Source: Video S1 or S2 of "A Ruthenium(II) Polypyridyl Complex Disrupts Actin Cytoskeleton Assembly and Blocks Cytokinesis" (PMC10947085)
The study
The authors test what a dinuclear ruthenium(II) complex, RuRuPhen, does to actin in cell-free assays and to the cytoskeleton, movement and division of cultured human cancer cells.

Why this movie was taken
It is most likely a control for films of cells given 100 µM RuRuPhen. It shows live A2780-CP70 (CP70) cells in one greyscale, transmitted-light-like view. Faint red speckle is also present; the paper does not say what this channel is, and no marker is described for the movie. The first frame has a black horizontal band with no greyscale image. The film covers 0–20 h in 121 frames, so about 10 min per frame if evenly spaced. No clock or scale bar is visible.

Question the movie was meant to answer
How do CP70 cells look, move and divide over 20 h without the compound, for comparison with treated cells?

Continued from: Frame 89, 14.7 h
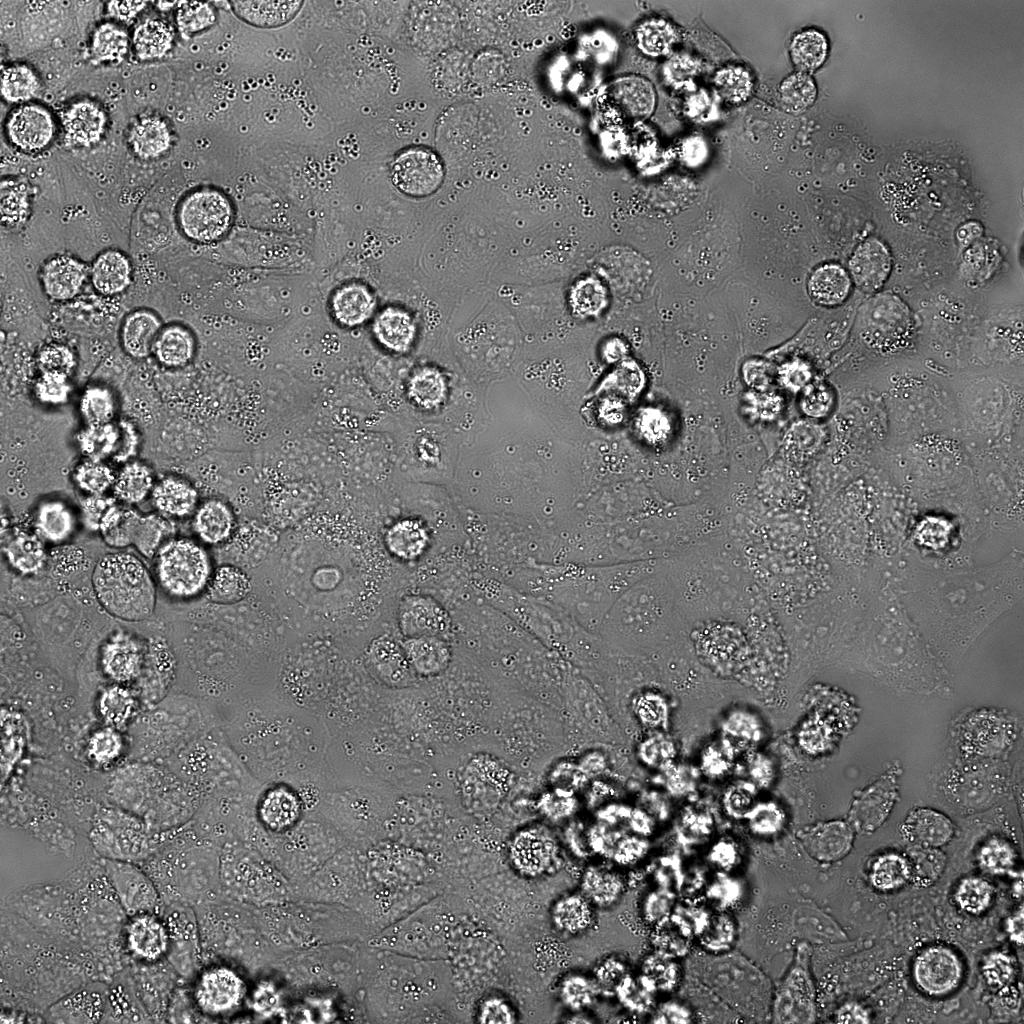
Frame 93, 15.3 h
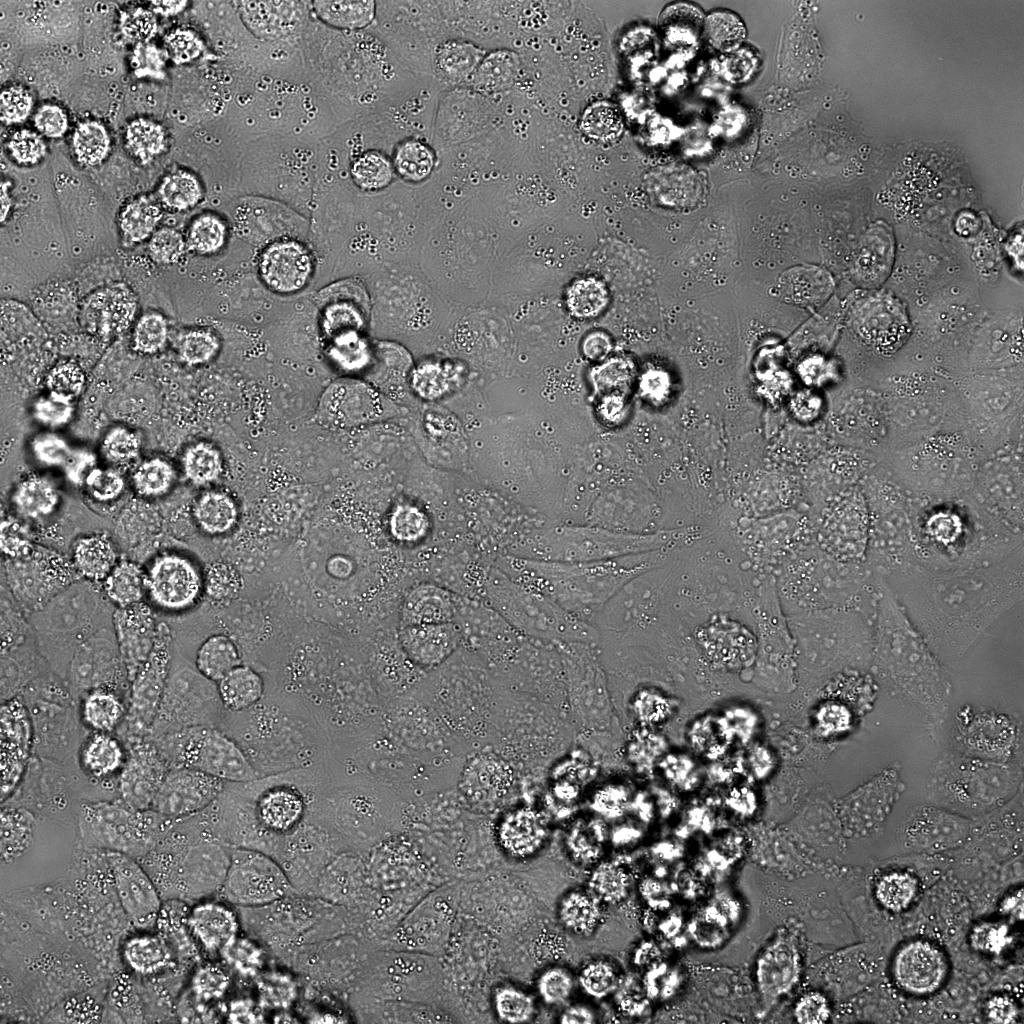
Another run of mitoses passes through the left of the field. A sphere there splits by 14.8 h while its flat neighbour swells and rounds. That neighbour shows a band across its middle at 15.0 h, probably the aligned chromosome plate, and four round cells occupy the site by 15.3 h. A second neighbour, flat at 14.7 h, becomes a large sphere by 15.2 h. Below, another cell rounds by 14.8 h and is a pair by 15.2 h, as is the isolated upper sphere. A flat cell touching the large undivided sphere by the lower-left chain also rounds at 14.8 h and has divided by 15.2 h, so that sphere is overtaken by its own neighbour.

The pair beside the upper-right cluster flattens from 14.8 h, so its spreading was merely delayed. The daughters below the right gap also thin further. In contrast, the round pair left of the central gap shifts over spread neighbours and partly out of focus, supporting weak substrate attachment. The upper-right ring compacts again, so its contacts remain mobile.

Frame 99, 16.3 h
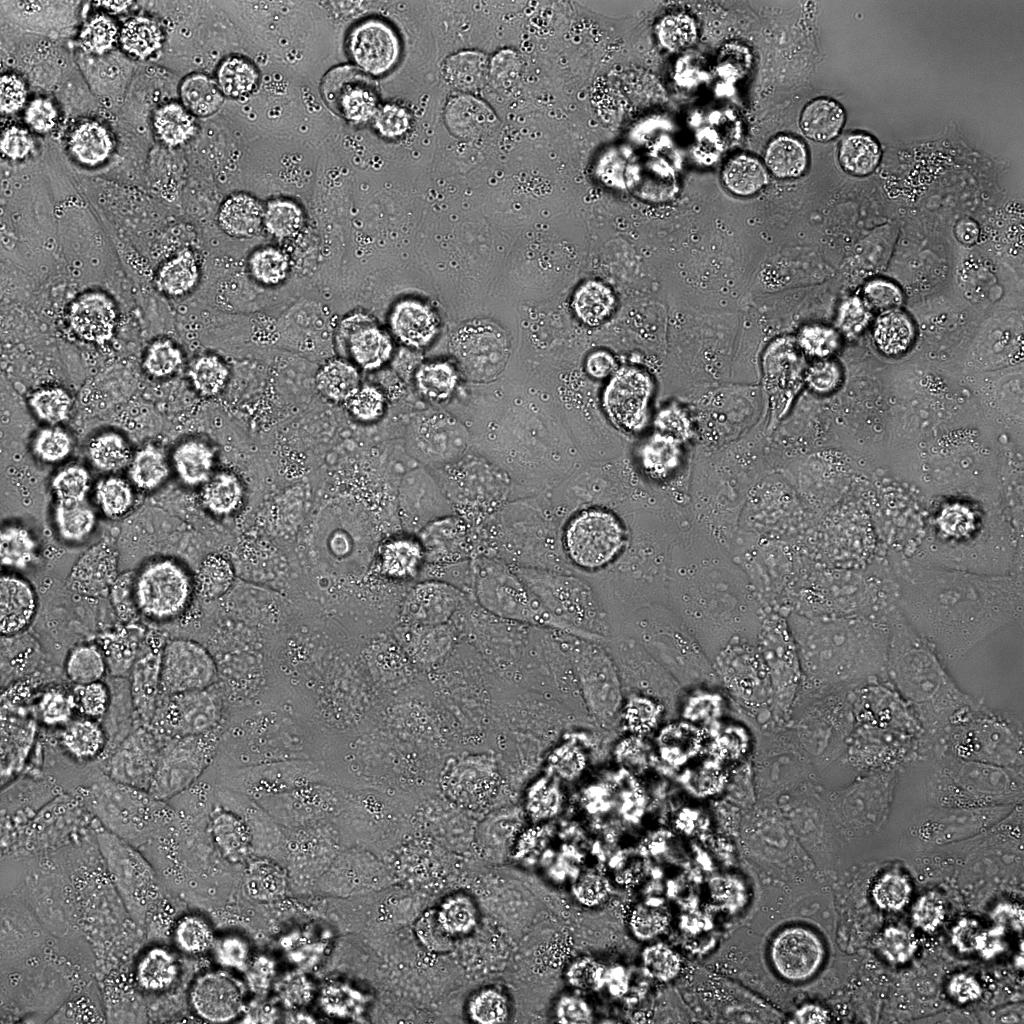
Mitosis continues at a high rate, and duration varies from cell to cell. Beside the upper-right cluster, a cell rounds by 15.7 h, elongates at 16.0 h as expected of anaphase, and is a pair by 16.2 h; its neighbour follows by 16.3 h. The sphere near the right gap stays round from 15.7 to 16.2 h before splitting, whereas the large left sphere beside the lower chain remains undivided throughout, probably in prolonged mitosis. A newly rounded cell stands in the central island.

Some daughters end up stacked. At the upper centre, an unusually large flat cell rounds by 15.8 h and is two cells by 16.3 h, a paler one low on the substrate and a sharp, refractile sphere overlapping it. A sphere at the lower centre likewise becomes two overlapping outlines in different focal planes. A tilted spindle would leave one daughter above its sister, offering another route to round cells perched off the substrate.

Readhesion remains uneven: a lower-left pair born by 15.8 h has nearly flattened by 16.3 h. In the small clump by the right gap, one cell draws out a tapered tail, suggesting that some clumped cells can still reattach.

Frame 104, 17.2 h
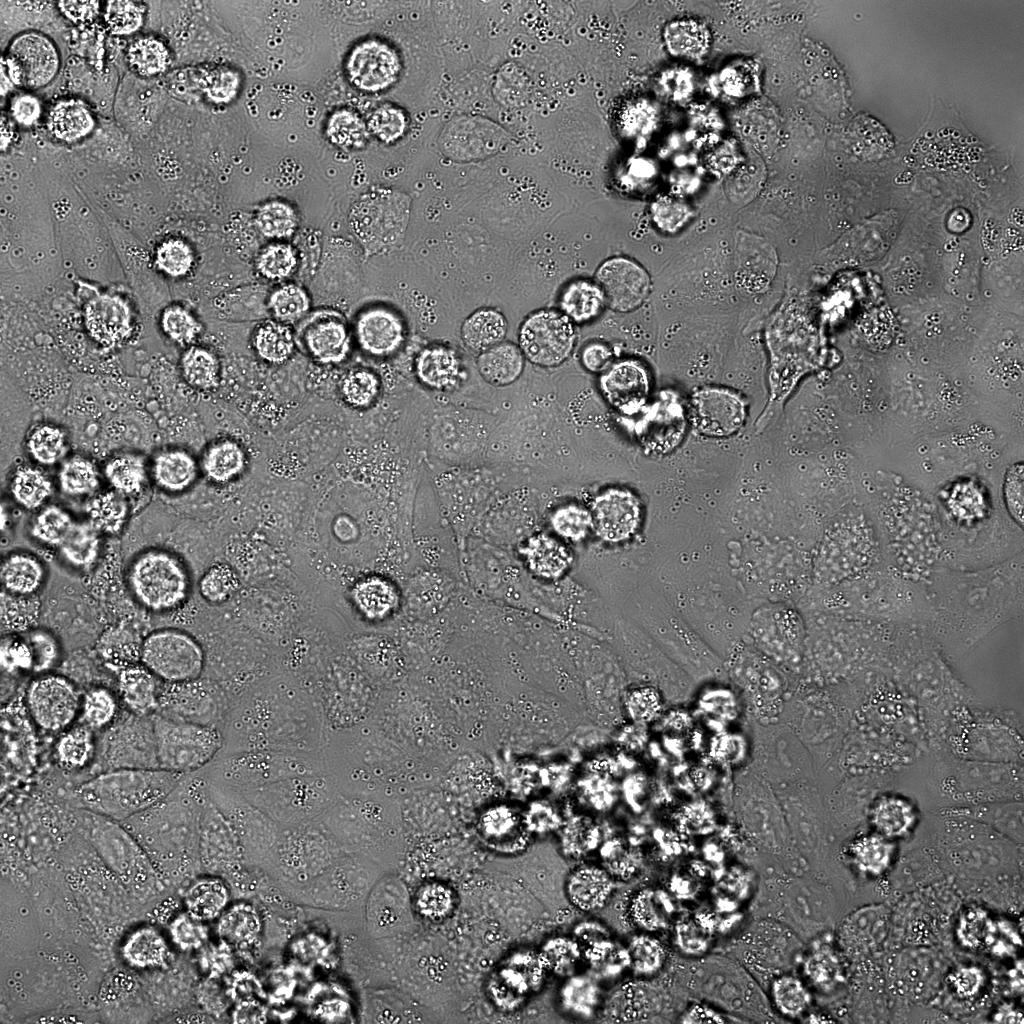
Mitosis sweeps through cells around the central gap, and one spindle stage can now be read directly. Right of the central cluster, a granular cell is round by 16.5 h. It shows a line across its middle at 16.7 h, probably the metaphase plate, and is two daughters by 17.0 h. Beside the bright clump, several flat cells round by 16.8–17.2 h; one is already lengthening, perhaps entering anaphase. Of two neighbouring spheres below, one divides by 17.2 h while the other stays whole. The large sphere beside the lower-left chain remains undivided, strengthening the case for prolonged mitosis.

Readhesion also succeeds: the two pairs beside the upper-right cluster largely flatten, and the tapered cell by the right gap broadens while carrying rounded clump members. Stacked sisters differ: at the upper centre, the lower daughter has flattened by about 16.8 h, while the upper one stays round. At the lower centre, a thin cell likewise lies beside a still-round, probable sister. A daughter held off the substrate by its sister's position may simply lack anything to spread on.

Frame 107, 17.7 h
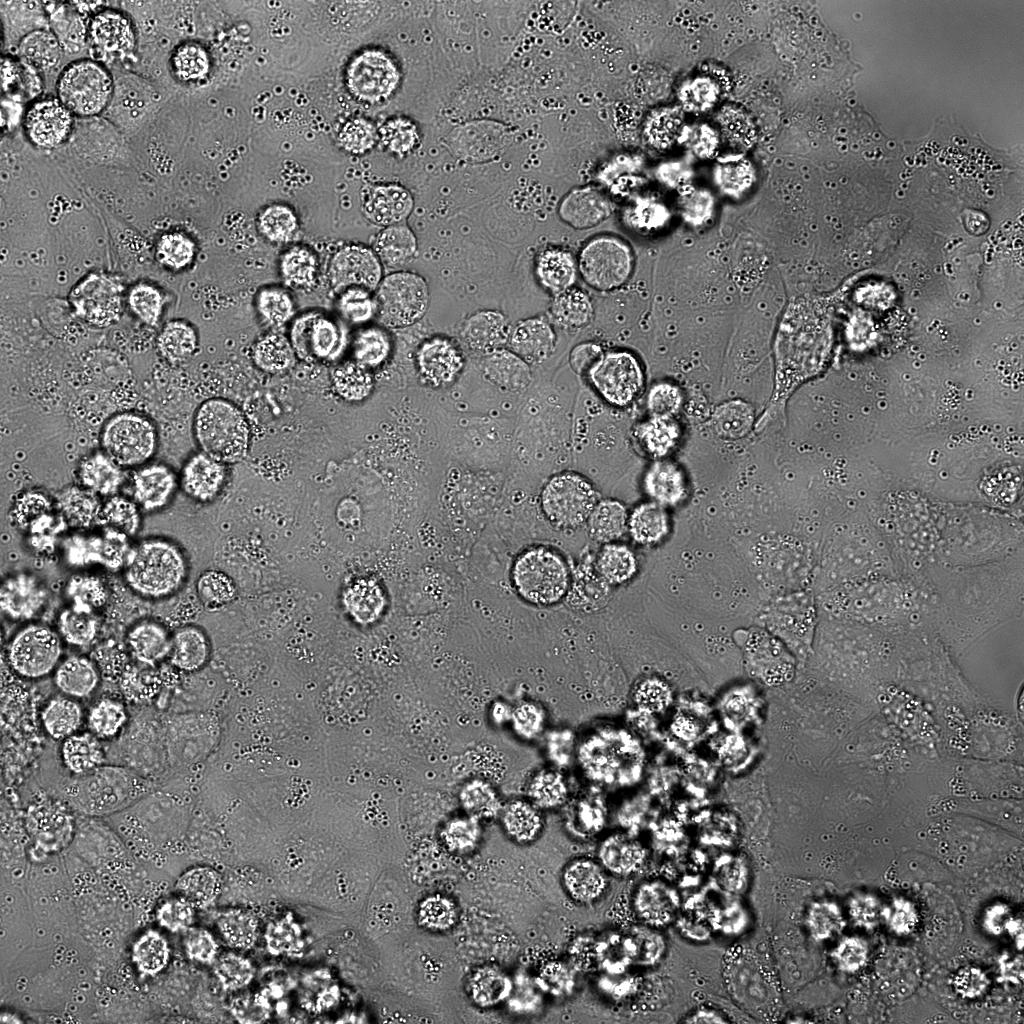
Mitotic entry and exit continue side by side around the central gap. A granular, flat cell at its upper left at 17.2 h is a sphere by 17.3 h and two touching daughters by 17.7 h. The sphere left whole beside the earlier pair lengthens at 17.3 h, as expected of anaphase, and has divided by 17.5 h; one daughter is already thinning as its cortex presumably relaxes. Several other cells round up nearby, including two flat cells within the gap. At the left, an oval cell rounds and then divides, but the large sphere by the lower-left chain is still uncleaved, so its prolonged mitosis probably reflects delay rather than slow culture-wide division.

Round cells from two separate groups join into a curved chain across the gap by 17.5 h. This rapid regrouping favours passive drifting and weak cell–cell sticking over crawling. In contrast, the tapered cell by the right gap draws out a longer process at its upper end, consistent with active adhesion and protrusion.

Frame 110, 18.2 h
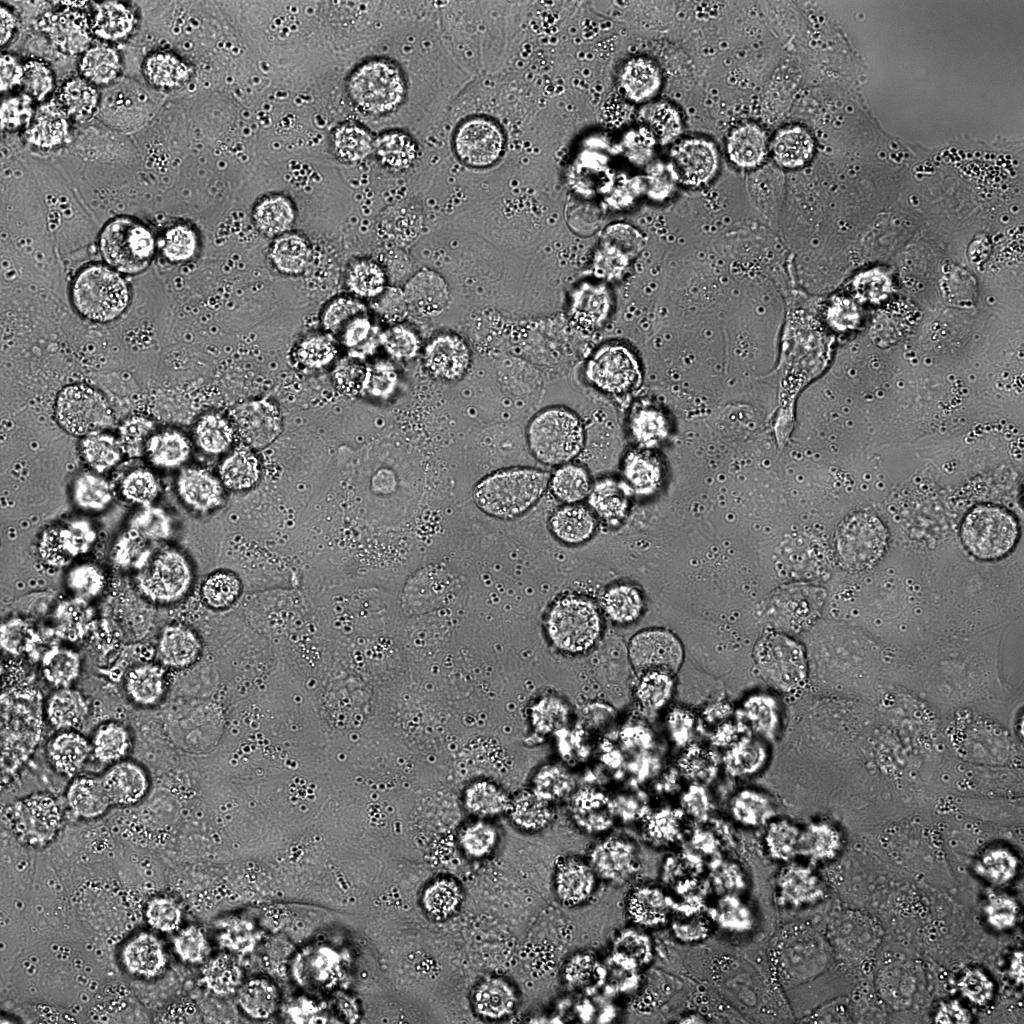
Mitosis continues quickly around the central gap. A large sphere in the curved chain is replaced by two touching daughters by 18.0 h. A flat cell beside it has become a large sphere by then, and another, angular at 18.0 h, is a smooth teardrop by 18.2 h. Its taper probably marks a last adhesion not yet released as the cortex stiffens. Below the upper-right cluster, a sphere also divides, while a flat cell to its left rounds by 18.0 h. At the lower left, a flat cell rounds by 17.8 h and is a pair by 18.2 h; a new sphere at the right edge may show a metaphase plate.

Readhesion keeps pace in places: three partly rounded cells right of the central cluster have flattened.

The round cells' contacts stay weak. The chain breaks at its lower end, and a clump of four slides into the lower mass, again favouring passive drift. The tapered cell by the right gap instead narrows and extends a thin upper process, suggesting active remodelling of its adhesions.

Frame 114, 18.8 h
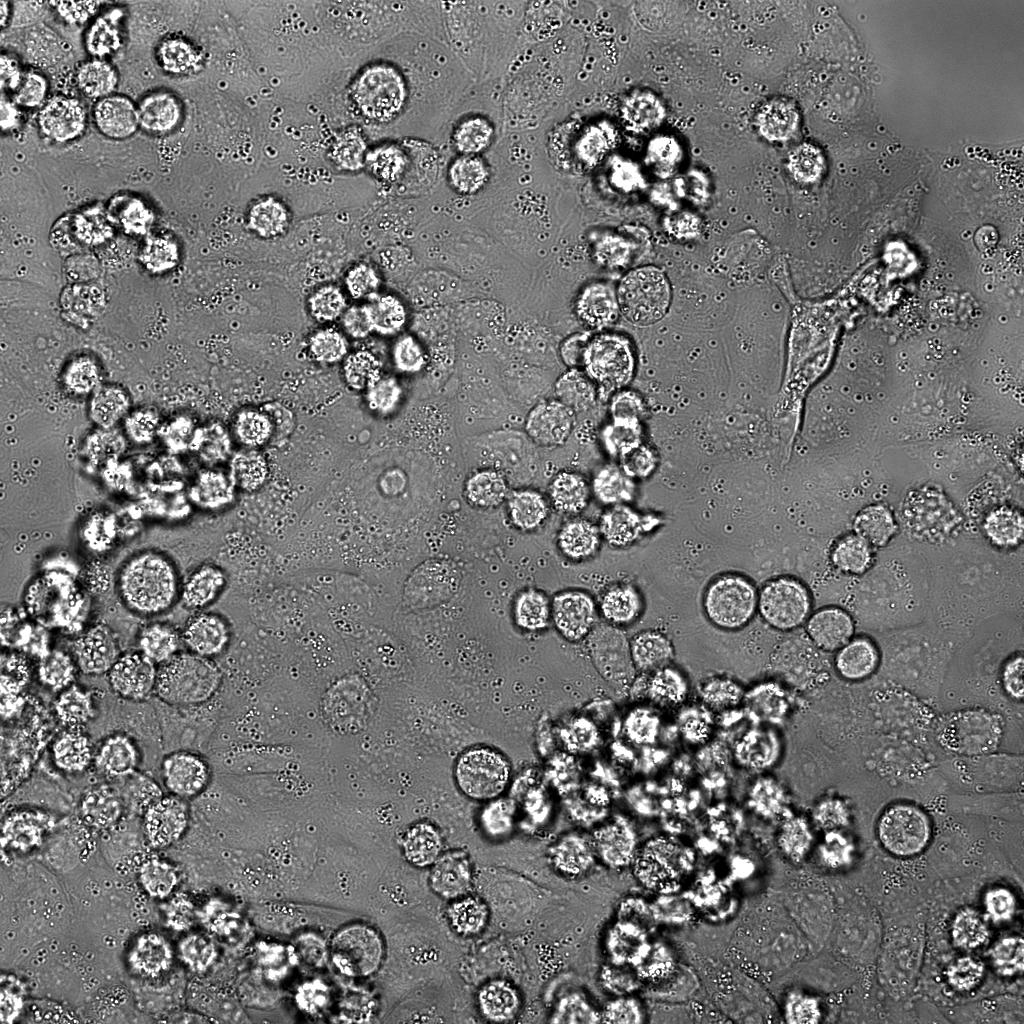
The run of mitoses moves to cells right of the lower mass, where spread cells round up in turn. One divides between 18.5 and 18.7 h and another by 18.8 h, leaving two large spheres uncleaved beside the second pair. Just below, a flat cell with long tapering ends at 18.7 h is a smooth sphere by 18.8 h, so adhesion release and cortical rounding can fit within one frame.

Several earlier readings are confirmed. The teardrop cell near the central gap loses its taper by 18.3 h and is two daughters by 18.5 h. Its large neighbour lengthens at 18.5 h, probably in anaphase, and has divided by 18.7 h. The right-edge sphere with the possible metaphase plate also divides by 18.5 h. At the upper left, a large sphere's daughters are already thinning. The large sphere beside the lower-left chain remains single, consistent with mitotic delay. The round daughter at the upper centre has still not respread more than two hours after its birth, so the two persist for different reasons.

The tapered cell grows a third arm toward the bright bodies, further evidence of active protrusion.

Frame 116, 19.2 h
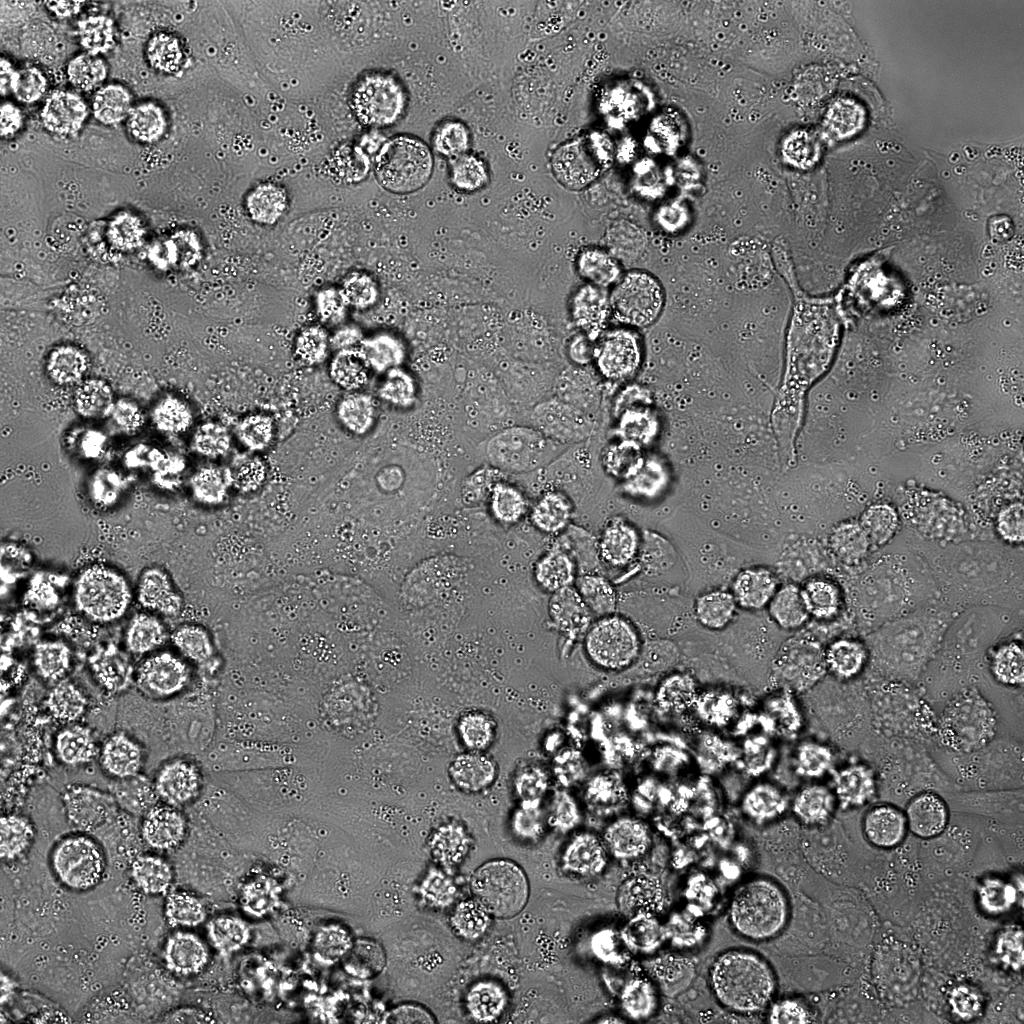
Mitotic entry and exit remain closely matched around the lower mass. Both large spheres right of it have divided by 19.2 h, and the sphere on its left is a pair by 19.0 h. The tapering cell that rounded at 18.8 h is slightly oval at 19.0 h, as expected of anaphase, and two equal daughters by 19.2 h. Meanwhile several flat neighbours round up. One below the mass is nearly spherical by 19.0 h, with a small residual point, and the spindle-shaped cell beneath it follows by 19.2 h, probably as last adhesions release.

The long-lived sphere beside the lower-left chain stays single but looks rougher; it may be leaving mitosis without cleavage, or blebbing under stress. The unspread daughter at the upper centre is rough too, while a flat cell beside it rounds into a smooth, pale sphere.

The tapered cell broadens as its third arm shortens and the bright bodies gather at its tip, suggesting contractile pulling, although loose bodies could have drifted there. Elsewhere, round cells keep shifting between groups, consistent with weak attachment.

